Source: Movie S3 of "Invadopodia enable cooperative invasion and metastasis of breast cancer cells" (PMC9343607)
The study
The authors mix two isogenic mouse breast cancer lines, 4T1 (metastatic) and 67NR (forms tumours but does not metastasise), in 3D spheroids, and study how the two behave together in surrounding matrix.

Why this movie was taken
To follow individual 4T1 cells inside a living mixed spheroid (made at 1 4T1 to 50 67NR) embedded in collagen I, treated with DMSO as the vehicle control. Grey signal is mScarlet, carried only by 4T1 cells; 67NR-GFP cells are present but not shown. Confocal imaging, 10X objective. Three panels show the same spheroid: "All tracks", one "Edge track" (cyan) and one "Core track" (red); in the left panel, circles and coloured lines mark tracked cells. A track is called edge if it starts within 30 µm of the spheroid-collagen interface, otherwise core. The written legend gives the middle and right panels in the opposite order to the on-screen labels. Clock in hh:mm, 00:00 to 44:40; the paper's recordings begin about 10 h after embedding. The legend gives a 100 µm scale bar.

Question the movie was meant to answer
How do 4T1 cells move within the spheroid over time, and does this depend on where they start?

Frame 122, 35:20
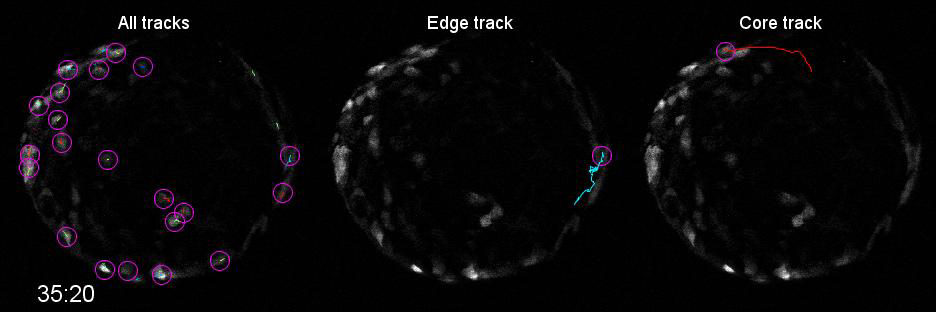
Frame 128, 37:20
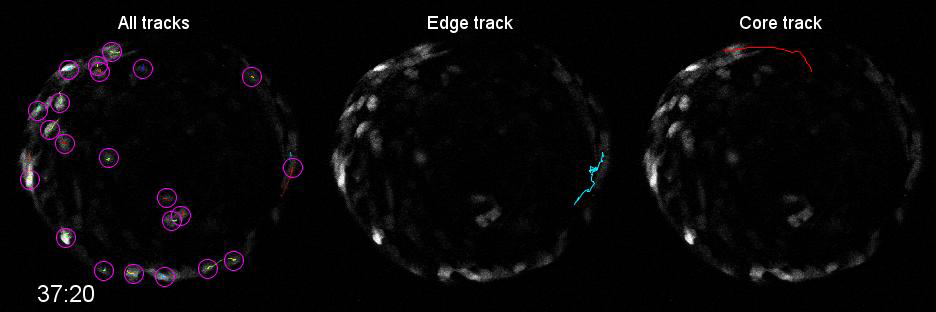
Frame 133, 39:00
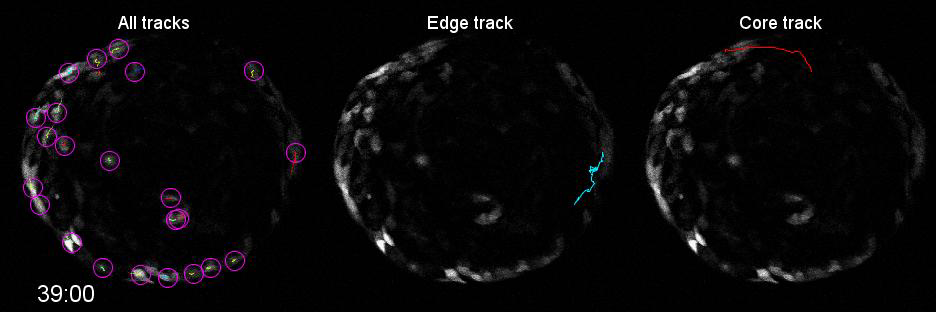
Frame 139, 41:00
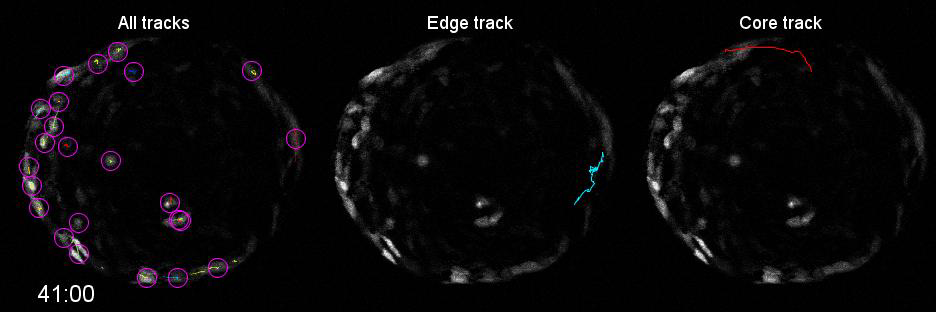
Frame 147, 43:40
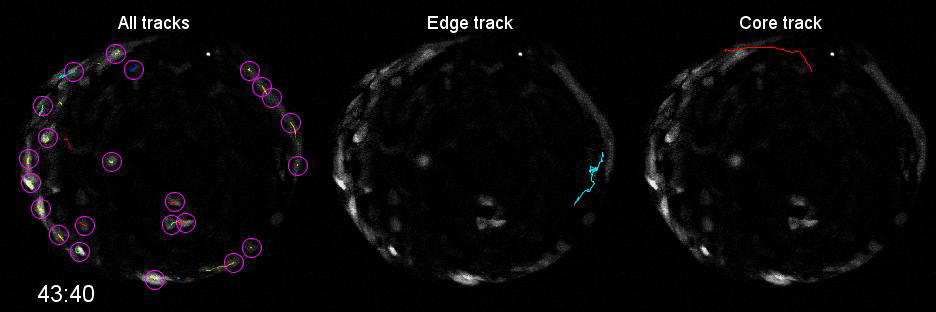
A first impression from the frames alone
The spheroid outline flattens into straight sides where 4T1 cells form a band. Seen: the upper-right border, curved and sparse early on, shows a thin straight line of 4T1 signal at about 35:20. By 42:00 this is a thicker, nearly straight band ending in a bend at the right. The upper-left 4T1-rich border also straightens from about 39:00. Meanwhile the lower-right rim becomes poorer in signal, and a cell climbs toward the band. The notes described the band as following the boundary but not the change in its curvature. Inference: joined, stretched 4T1 cells may act as a tension-bearing cable or sheet that flattens the surface, or aligned collagen bundles may pull it flat.

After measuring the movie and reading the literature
One side of a tumour spheroid goes flat
In one mixed breast-cancer spheroid, one of the two surface stretches named, at the upper right, went from rounded to straight over about two to three hours as its band of metastatic cells narrowed and brightened; whether those cells caused it is untested, and flat stretches elsewhere on the rim were not richer in them overall.

What could not be tested comes first: no movie or figure I found shows myosin, collagen or the matching 67NR cells for this spheroid, and nothing was cut or inhibited after the band formed. Cause is therefore open. The only indirect test possible, flatness against 4T1 signal around the rim, did not support the first reader's idea.

What is seen is a change of shape at one of the two named stretches, in one spheroid. At the upper right, sparse 4T1 cells form a straight inner line by about 33-35 h, but a fainter outer layer still bulges beyond it, so the outline stays round. Between about 39 and 42 h the two layers become one narrow, brighter band and the edge goes straight: its bulge over an 85 px (about 65 µm) chord falls from +5.5 px, near the 6.8 px of a circle, to about -3 px and stays there. Three thresholds agree. The middle of the flank moves in about 3 µm. Drift, saturation, splices and a gross focus jump do not explain it; a small change of section might.

The upper left is weaker: about 5.5 to 3.3 px in the same hours, but it had been as flat or flatter twice before.

Several measurements go against a special role for the band. Flat arcs did not become more common over the movie. The outline moved in elsewhere too, further at the bottom. In none of six time windows did flatness clearly follow 4T1 signal; in one (frames 90-105) flat arcs had significantly less, though in another (106-121) they had more on average. The lower left was also flat, and straight sides are visible in the 67NR channel of another spheroid, where unseen 4T1 may lie. A day 3 spheroid coated in 4T1 looks mostly round, but the automatic score found somewhat more flat arcs there than here, so it settles nothing.

My reading is local remodelling of the cell-collagen surface shortly before invasion. Active pulling by 4T1 cells, pulling by collagen or a starting strand, and simple faceting remain possible.

The authors show the end state in Fig 2h without comment in the passages I read. Figs 1, 3, 4, 6 and the image of Fig S5 were not opened. Related work on contractile outer layers and spheroid forces was seen only as abstracts. The z stack and 67NR channel of this spheroid would be the cheapest next test.

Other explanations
1. Active tension in a 4T1 cable or sheet (about 20%; a possible cause within the best explanation). FOR: flattening coincides with narrowing and brightening, and the edge ends slightly concave. AGAINST: curvature versus 4T1 signal gave rho 0.30, 0.20, 0.58, -0.01, 0.05, 0.26 in six successive windows; a cable would predict negative values, and 0 of 6 is clearly so. In frames 90-105 flat arcs had significantly LESS 4T1 (above all rotations). One window leans the other way: in 106-121 flat arcs carried more 4T1 (31.0 against 19.6), with rho about zero. Coverage is partial (44% of late arcs).
2. Pull from collagen or a nascent strand at the top (about 20%). FOR: both flanks change in the same 39:00-42:00 window and point to the top; strands follow in the paper. AGAINST: no protrusion seen; top poorly measured; collagen not imaged; upper-left change weak.
3. Ordinary faceting of a lumpy growing aggregate, with 4T1 lining a facet (about 35%). FOR: the lower left was also flat at frames 114-138 (kR -0.6 to -0.07; circle about -1); straight sides show by eye in S4's 67NR channel, including frame 60; the share of flat arcs is constant over time. AGAINST: the upper-right change is quick and well resolved; S4 may have unseen 4T1 cells at its sides.
4. Section effect in a single plane, 15 µm z-step (about 15%). FOR: an outer faint layer is lost as the band sharpens. AGAINST: steady interior spot, smooth frame correlations.
5. Overlay or display artefact (under 3%): band in both clean panels and in Fig 2h.
Rivals overlap and do not sum to 100%.

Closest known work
PMC9343607 (source; the ONLY paper I opened): 4T1 cells sort to the edge and later invade; the end state is pictured. Left as new against it: the dated, measured flattening of one stretch (39:00-42:00).
Abstract or opening only, not opened: 
PMC10618488: fibroblast capsule actively compresses cancer cells by actomyosin; same idea of a contractile outer layer; other cells, forces measured. 
PMC7192581: collective contractile forces of tumour spheroids on collagen, using spherical symmetry; no local facet. 
PMC7854660: collective invasion and force-mediated collagen deformation; no flat cell band in the abstract. 
PMC5993719: in freely growing spheroids nuclei are elongated and preferentially parallel (sentence cut off); no outline change. 
PMC8887745: imposed tangential or radial collagen fibres bias invasion.
Because none was read in full, novelty beyond the source paper is unverified.

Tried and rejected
Arc-by-arc polar curvature was noisy where 4T1 is sparse. Rim-wide curvature against 4T1 signal found no clear negative link in 0 of 6 windows; that detector did flag the upper-right facet (angles 24-32), so it can see the known case, but coverage is limited. Automated facet comparison across movies was unusable for S4, S6 and S7; for S2 it scored MORE flat arcs (0.165) than S3 (0.095), so my by-eye 'mostly round' for 4T1-coated S2 is not backed by that number and is not used as strong counter-evidence. S4 as the missing 67NR channel was rejected: another spheroid. A final frame-by-frame repeat with a relative threshold was not run (call limit). Lower-right loss of signal and a cell climbing to the band were not quantified.

